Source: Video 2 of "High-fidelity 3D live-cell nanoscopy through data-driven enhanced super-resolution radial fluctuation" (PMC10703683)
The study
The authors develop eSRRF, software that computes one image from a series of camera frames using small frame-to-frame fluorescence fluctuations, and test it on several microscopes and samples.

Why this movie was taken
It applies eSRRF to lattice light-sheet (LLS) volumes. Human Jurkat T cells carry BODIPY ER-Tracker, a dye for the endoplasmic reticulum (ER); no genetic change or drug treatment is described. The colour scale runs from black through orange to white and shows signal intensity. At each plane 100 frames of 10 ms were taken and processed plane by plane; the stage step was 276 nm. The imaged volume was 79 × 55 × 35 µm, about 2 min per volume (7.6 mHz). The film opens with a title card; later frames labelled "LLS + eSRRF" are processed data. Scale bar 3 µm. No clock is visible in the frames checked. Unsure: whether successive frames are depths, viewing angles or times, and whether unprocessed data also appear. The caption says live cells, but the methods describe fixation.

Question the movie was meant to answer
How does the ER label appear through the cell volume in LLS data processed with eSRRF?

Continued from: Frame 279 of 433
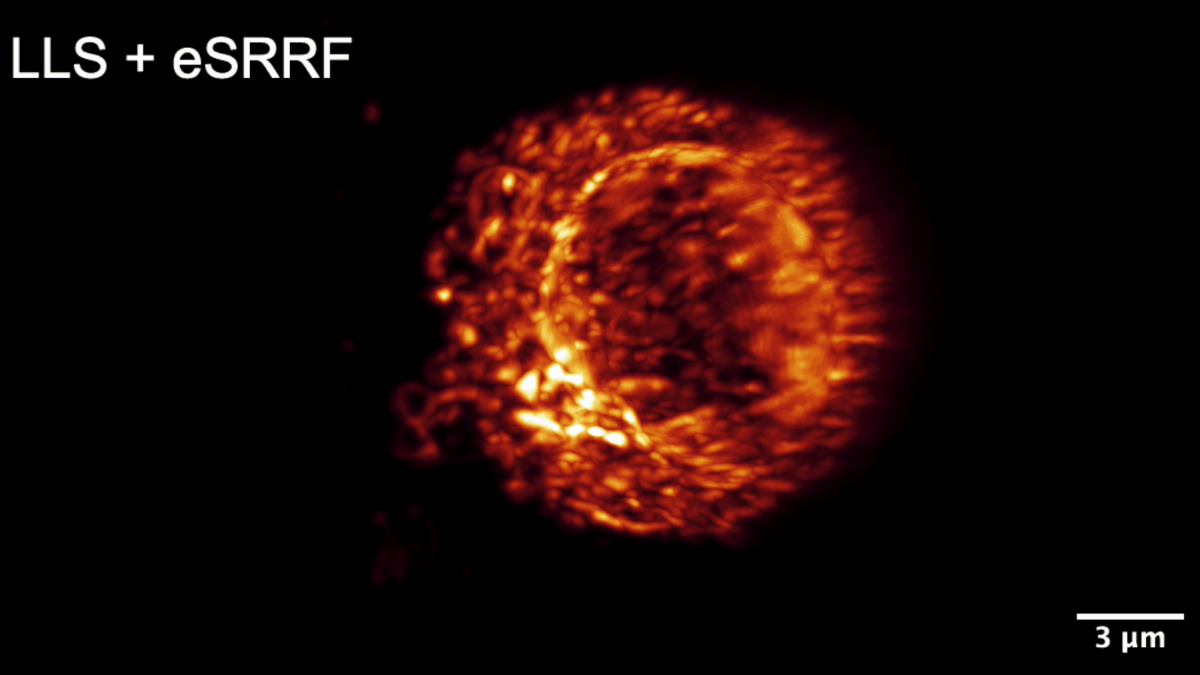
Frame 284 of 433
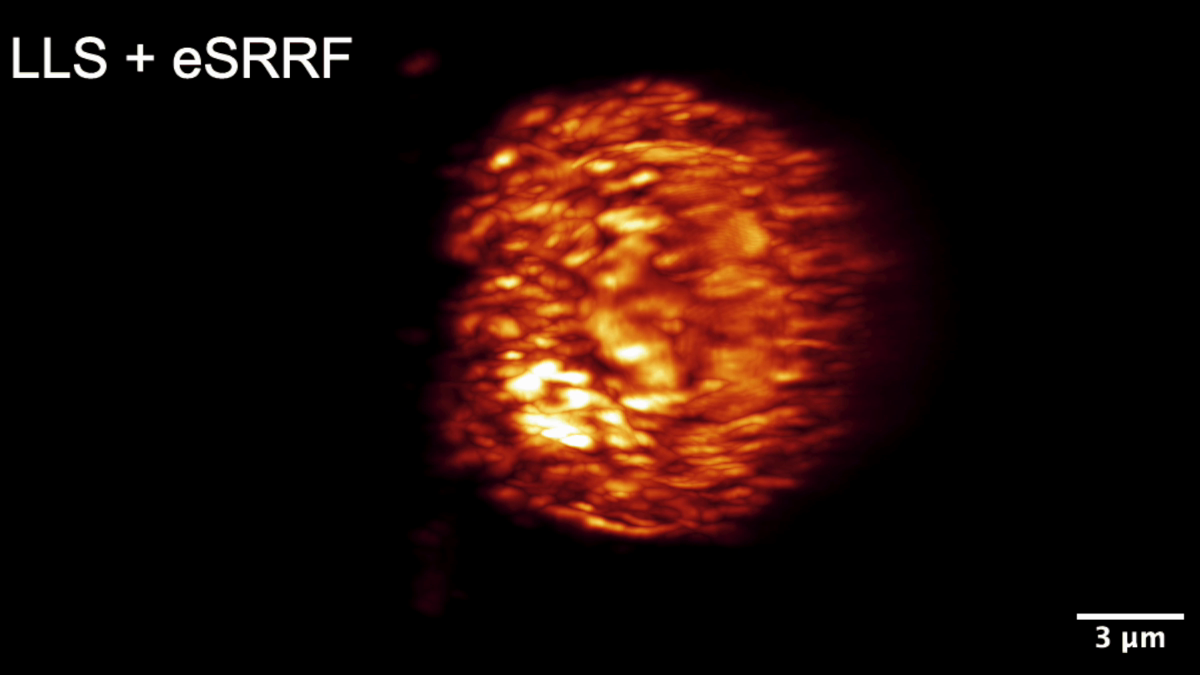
The ER and nuclear envelope are not contracting around the nucleus; the view is turning quickly, bringing the envelope's sides across its face. The lobe-side envelope and the far patches each cross inward by about 1.5-2 µm, halving the gap between them from nearly 7 to about 3 µm and nearly closing the dim nuclear interior. The upper envelope holds its level, as foreshortening predicts but shrinkage would not. The formerly thin envelope line becomes a patchy band 1-2 µm wide, probably membrane and adjoining ER seen obliquely and blurred axially rather than swollen.

The main bright puncta hardly shift, so a gap opens between them and that band, while the satellite beside them still moves outward by about 1 µm. The main puncta are probably near their widest projected position and separated in depth from that part of the envelope, so their earlier apparent contact was partly overlap; the satellite lies at yet another depth. Material outside the cell spreads apart as it swings inward, suggesting perspective with the lobed side approaching the viewer; the puncta would then have started behind the nucleus. The lobes now overlap the cell body and have not visibly retracted.

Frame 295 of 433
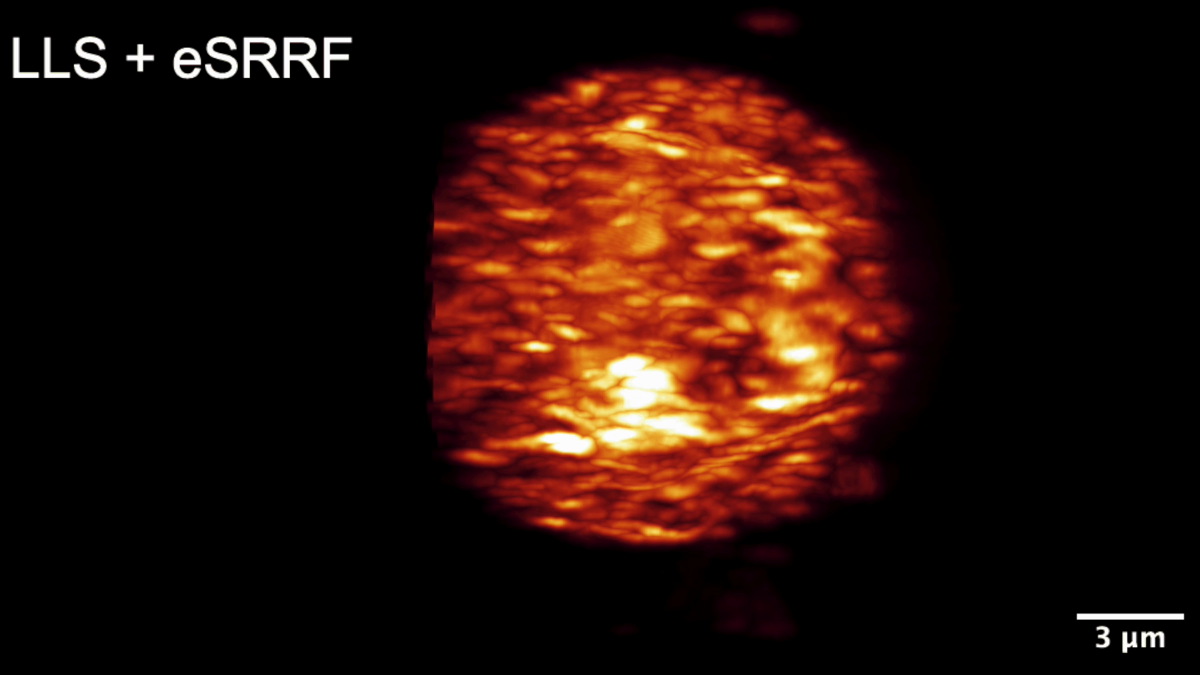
The ER and nuclear envelope are keeping their arrangement while the view turns through the cell's side. The patchy lobe-side band crosses the nuclear region by almost 5 µm, while a broad patch on the far side drifts about 3 µm the other way; they overlap midway, then separate. That is how near and far walls of a rotating shell should pass each other, so these are probably membrane and adjoining ER on opposite faces of the nucleus.

The bright puncta now reverse and follow the lobe-side band by about 2.5 µm, supporting the idea that they started behind the nucleus and have passed their widest projected position. The cluster looks narrower here, probably because of the angle.

Dim-cored lobes about 1 µm across reappear along the opposite edge, so they were overlapped rather than retracted. Long strands beneath the nucleus may be envelope or ER sheets seen edge-on. The straight edge opposite the lobes is probably cropped, leaving that cytoplasm's full extent unknown.

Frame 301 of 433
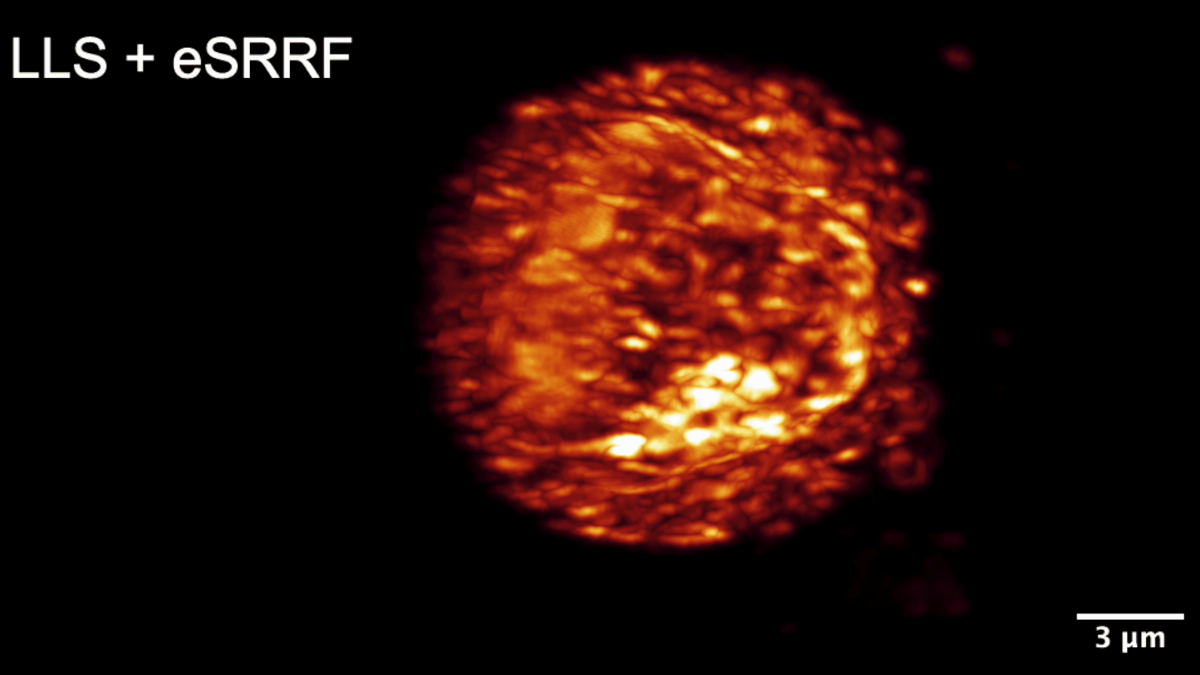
The ER and nuclear envelope still hold their arrangement; the turn is bringing the open nucleus back into view. The lobe-side band moves outward about 1.5 µm as two hazy patches opposite drift the other way, uncovering a dim nuclear interior crossed by rings. The patchy band also tightens into a thin curved line, supporting the idea that its 1-2 µm width came from oblique viewing and blur, not swollen membrane.

The upper bright puncta travel about 2.5 µm or slightly more, while the outlying punctum moves just under 2 µm. They therefore probably lie at different depths, favouring several bodies over one solid ER mass, perhaps lysosomes, vesicles or lipid droplets. The dim gap reopens within the cluster, so its narrower look last time was probably overlap. Having started behind the nucleus, the cluster now probably crosses its near face.

Lobes along the neighbouring edge return as hollow rings about 1 µm across, consistent with membrane around dye-poor contents. Material outside the cell draws together as it swings outward, as expected if the lobed side is now receding.

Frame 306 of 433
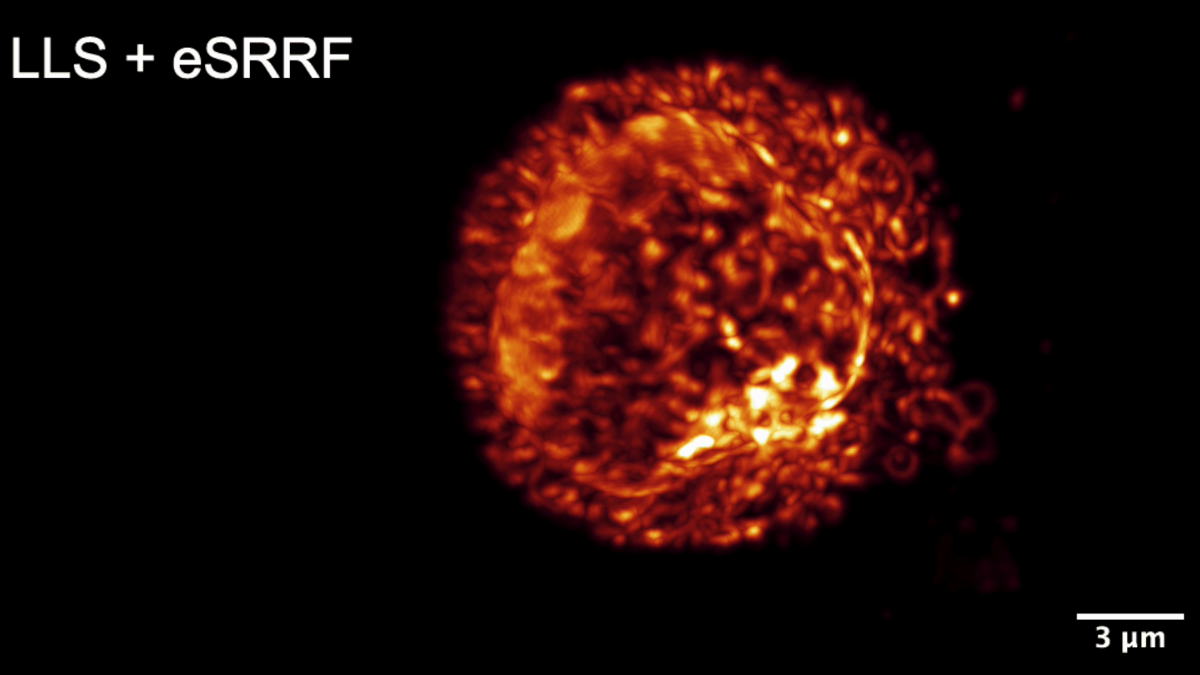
The ER and nuclear envelope still keep their arrangement; the view is turning toward the nucleus's open face. The lobe-side envelope barely shifts but tightens into a thin, nearly continuous curve, as expected for membrane reaching the profile of a rounded nucleus. With the patchy far wall, it frames a nucleus about 10 µm across, close to the earlier 9.5 µm estimate.

The main puncta travel nearly 2 µm toward that envelope and close the gap, again probably by overlap in projection. The outlying punctum moves farther, about 2.3 µm, reversing the previous order of speeds. It is probably passing nearest the viewer while the cluster nears its widest position, so separate depths still fit without independent transport.

Streaks in the rim become spots and small rings, supporting axial blur over aligned ER. Beyond the envelope, a thin-walled ring about 1.5-2 µm across and smaller lobe rings emerge into view; they could be blebs or vesicles with dye-poor contents.

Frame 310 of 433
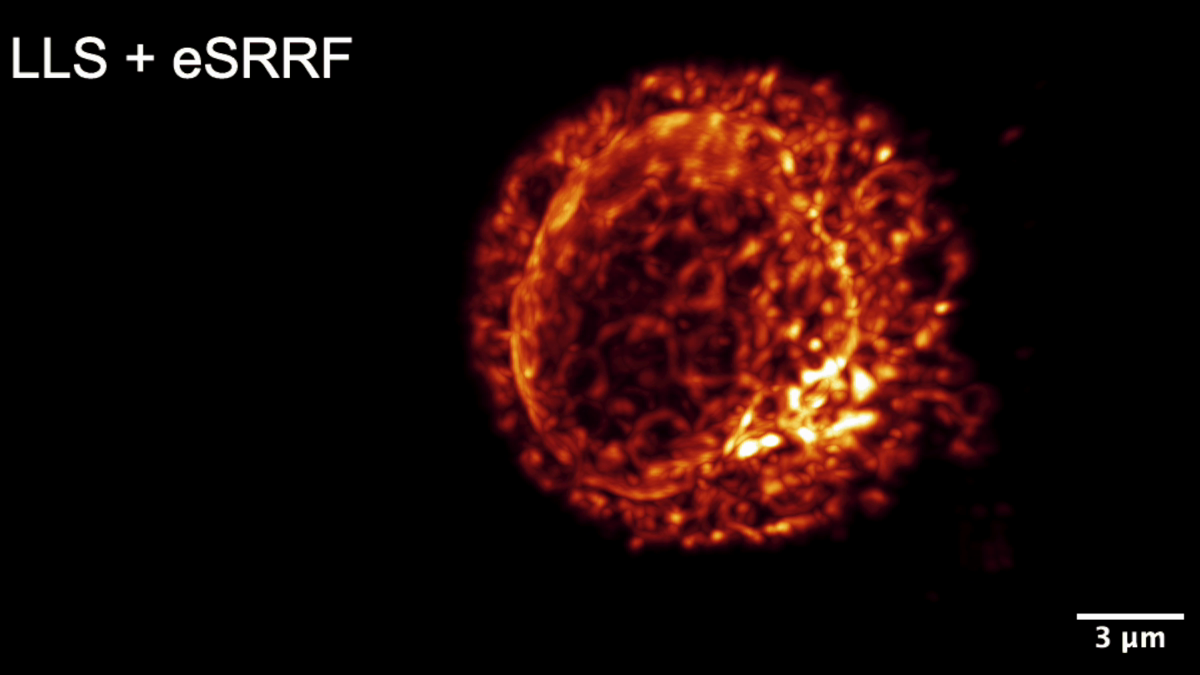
The ER and nuclear envelope still hold their arrangement as the view turns onto the nucleus's open face. The far wall tightens from a patchy band into a thin curve while the lobe-side envelope shifts inward slightly, framing a nucleus about 9.5 µm across. The opposite walls now look similarly thin, as expected for a rounded shell seen in profile.

The outlying puncta move nearly 2 µm and the main cluster about 1 µm, continuing their separation in depth. Some of the cluster now lies outside the lobe-side outline, while a fine strand borders its inner side. This partly revives the nuclear indentation I had weakened at frame 254: these vesicles, lysosomes or lipid droplets may occupy a shallow hollow. Resting lymphocytes tether the centrosome to the nucleus (PMC4802043), so centrosome-associated organelles could sit there, though overlap could mimic a hollow.

Rings 1-2 µm across sharpen over the darker nucleus, probably organelle membranes in cytoplasm above or below it, or envelope folds. The lobe rings dim or overlap neighbouring structures, so their fading need not mean retraction.

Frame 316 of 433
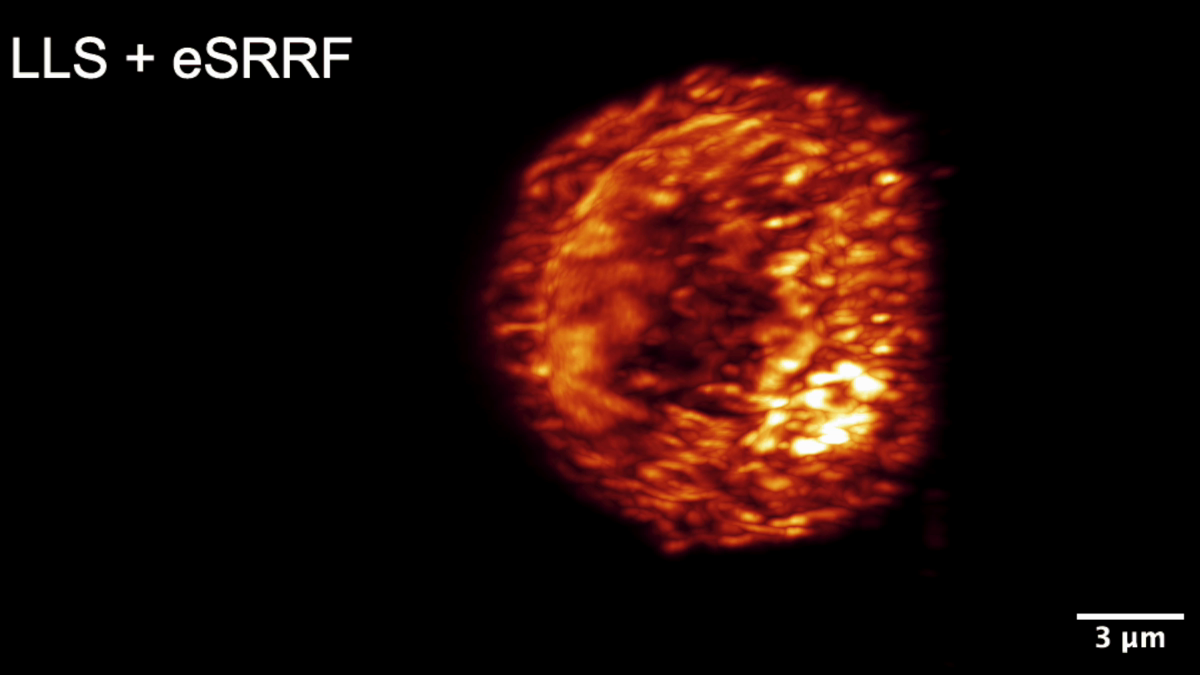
The ER and nuclear envelope still look unremodelled; the view is turning off the nucleus's open face. The far envelope shifts inward about 1 µm and widens from a thin line into hazy patches 2-3 µm across, while the lobe-side curve moves inward and breaks up, as expected for opposite walls of a rounded shell leaving profile. Material outside the cell swings inward about 2 µm, accelerating and drawing together, so the lobed side is probably passing its widest position and receding. The lobes merge into a straight, probably cropped edge rather than visibly retracting.

The bright puncta shift outward only about 0.5 µm, so they are probably near their own widest position. They now surround a dim core, perhaps as vesicles, lysosomes or lipid droplets clustered around a dye-poor centre. The fine strand bordering them no longer forms a smooth wall, leaving the indentation suggested last time unconfirmed.

The short strand outside the far envelope persists and sharpens before streaking becomes strong. That modestly revives it as real ER, although its continuity with the envelope is unresolved.

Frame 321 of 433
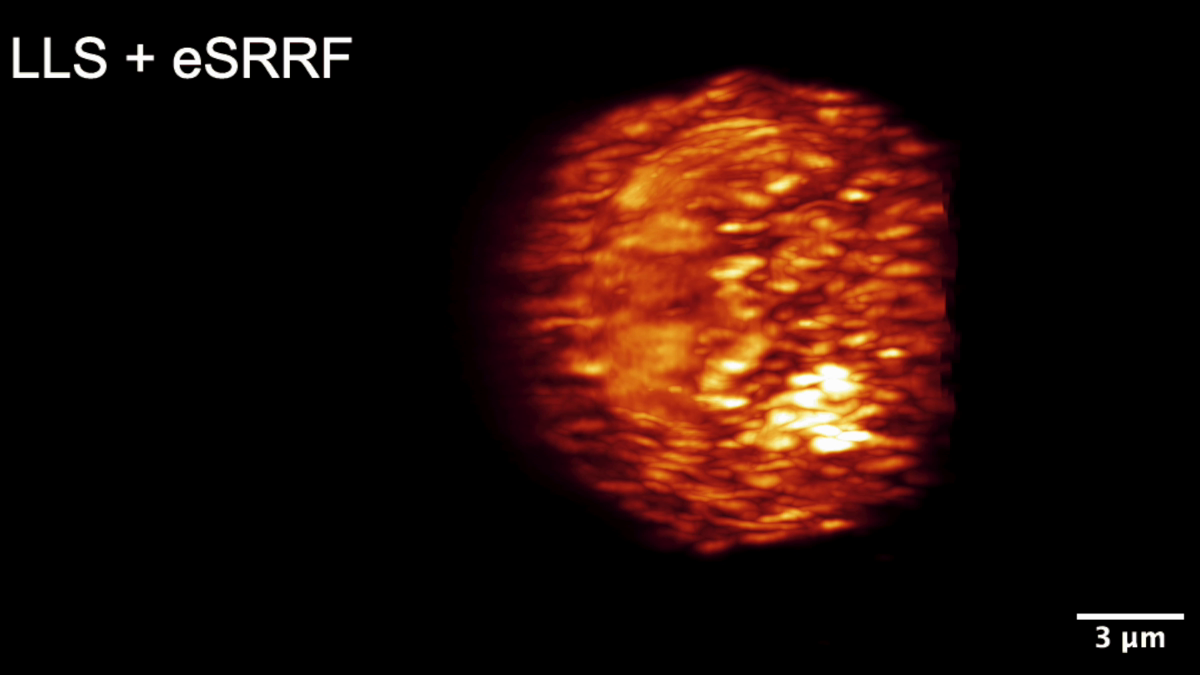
The ER and nuclear envelope keep their arrangement while the nucleus turns shut again, as its opposite walls swing across it. The far wall's hazy patches move inward by about 2.2 µm and the lobe-side band by about 1.4 µm the other way, more slowly at first, narrowing the gap between them from nearly 6 to about 2 µm. The upper envelope holds its level, so this is probably foreshortening of an intact shell, not nuclear shrinkage. If the lobed side is receding, the far wall is probably crossing the near face.

The main puncta reverse and drift inward about 0.6 µm, while smaller ones beside the nucleus move about 1.1 µm, again placing these bodies at different depths. The cluster's dim core closes up, so it was probably a gap between lysosomes, vesicles or lipid droplets; I no longer favour a dye-poor centre.

The short strand merges with similar streaks, leaving its identity as ER unresolved. The jagged straight edge supports cropping, so the cytoplasm there remains incompletely shown.

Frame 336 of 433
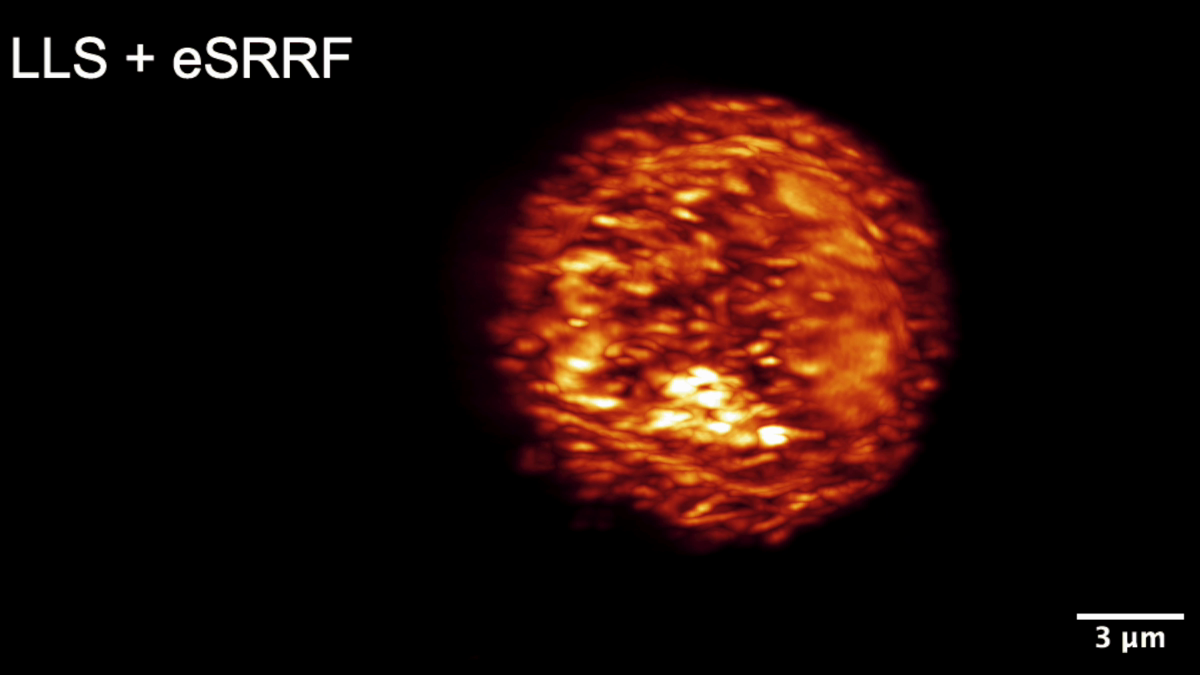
The ER and nuclear envelope keep their arrangement as the nucleus opens again, now roughly mirror-reversed from its earlier open view. Its far wall moves about 5 µm across it and the lobe-side band about 4 µm the other way. They overlap early, then separate to uncover a dim interior, with the far wall slowing near the end as expected near profile. A thin smooth line then emerges outside its hazy patches, framing a nucleus about 10 µm across; its similar size from this side supports a rounded, intact envelope.

The main puncta follow the lobe-side band by about 3.3 µm, but one bright body at the cluster's edge barely moves at first and then lags, covering only about 1.8 µm. Different depths, rather than independent transport, probably explain this, again favouring several lysosomes, vesicles or lipid droplets. Small dim gaps return between them.

The straight edge gives way to a rounded outline, as a cropped face would when turned out of profile; a cell releasing an adhesion is much less likely.

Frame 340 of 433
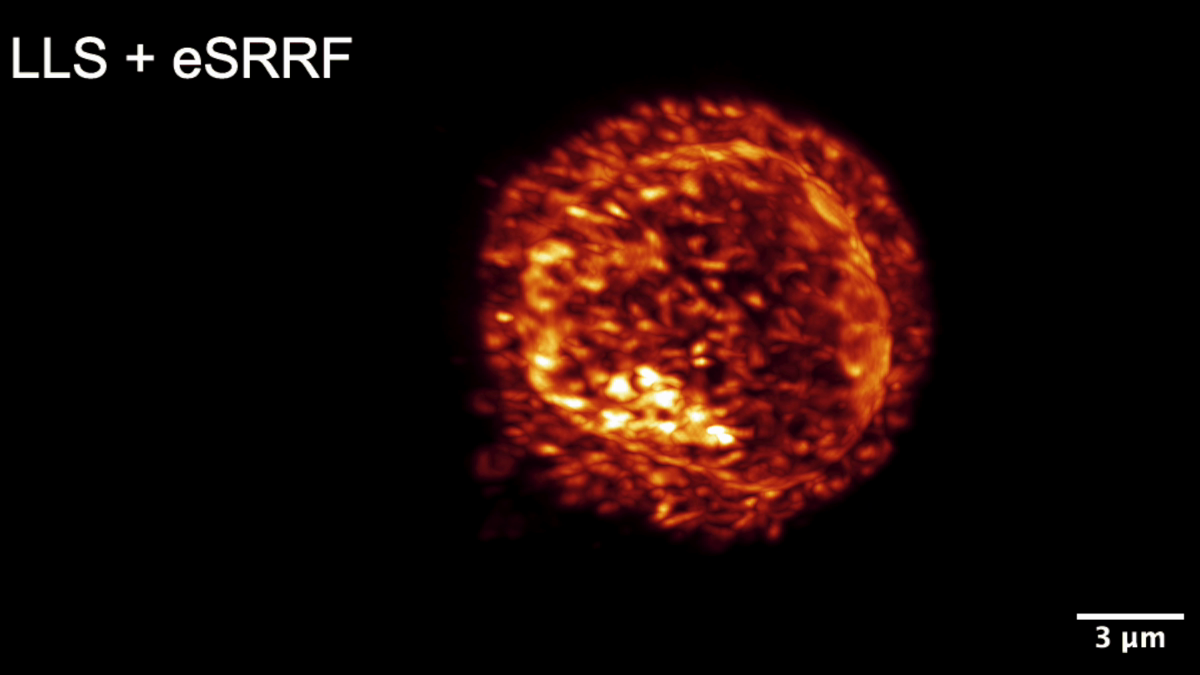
The ER and nuclear envelope still keep their arrangement as the view turns further onto the nucleus's open face. The far wall's hazy patches move outward by about 0.8 µm while the thin line outside them drifts slightly inward, so they merge into one sharp curve, as membrane entering profile should. With strands below and the patchy lobe-side band, it nearly encloses a nucleus about 10 µm across, filled in projection with small rings and spots that were streaks before.

The bright puncta shift steadily toward the lobe-side band by about 1.5-1.7 µm. The body at the cluster's edge no longer lags clearly, so its earlier delay does fit viewing geometry rather than transport. The lower envelope again runs along the cluster's outer side, as at frame 254, favouring bodies over or under the nucleus, probably behind it now.

A small punctum moves about 2 µm, crossing the lobe-side band, which shifts only about 0.9 µm. It is probably a vesicle or short ER element in cytoplasm outside the envelope, rather than part of the nuclear membrane.

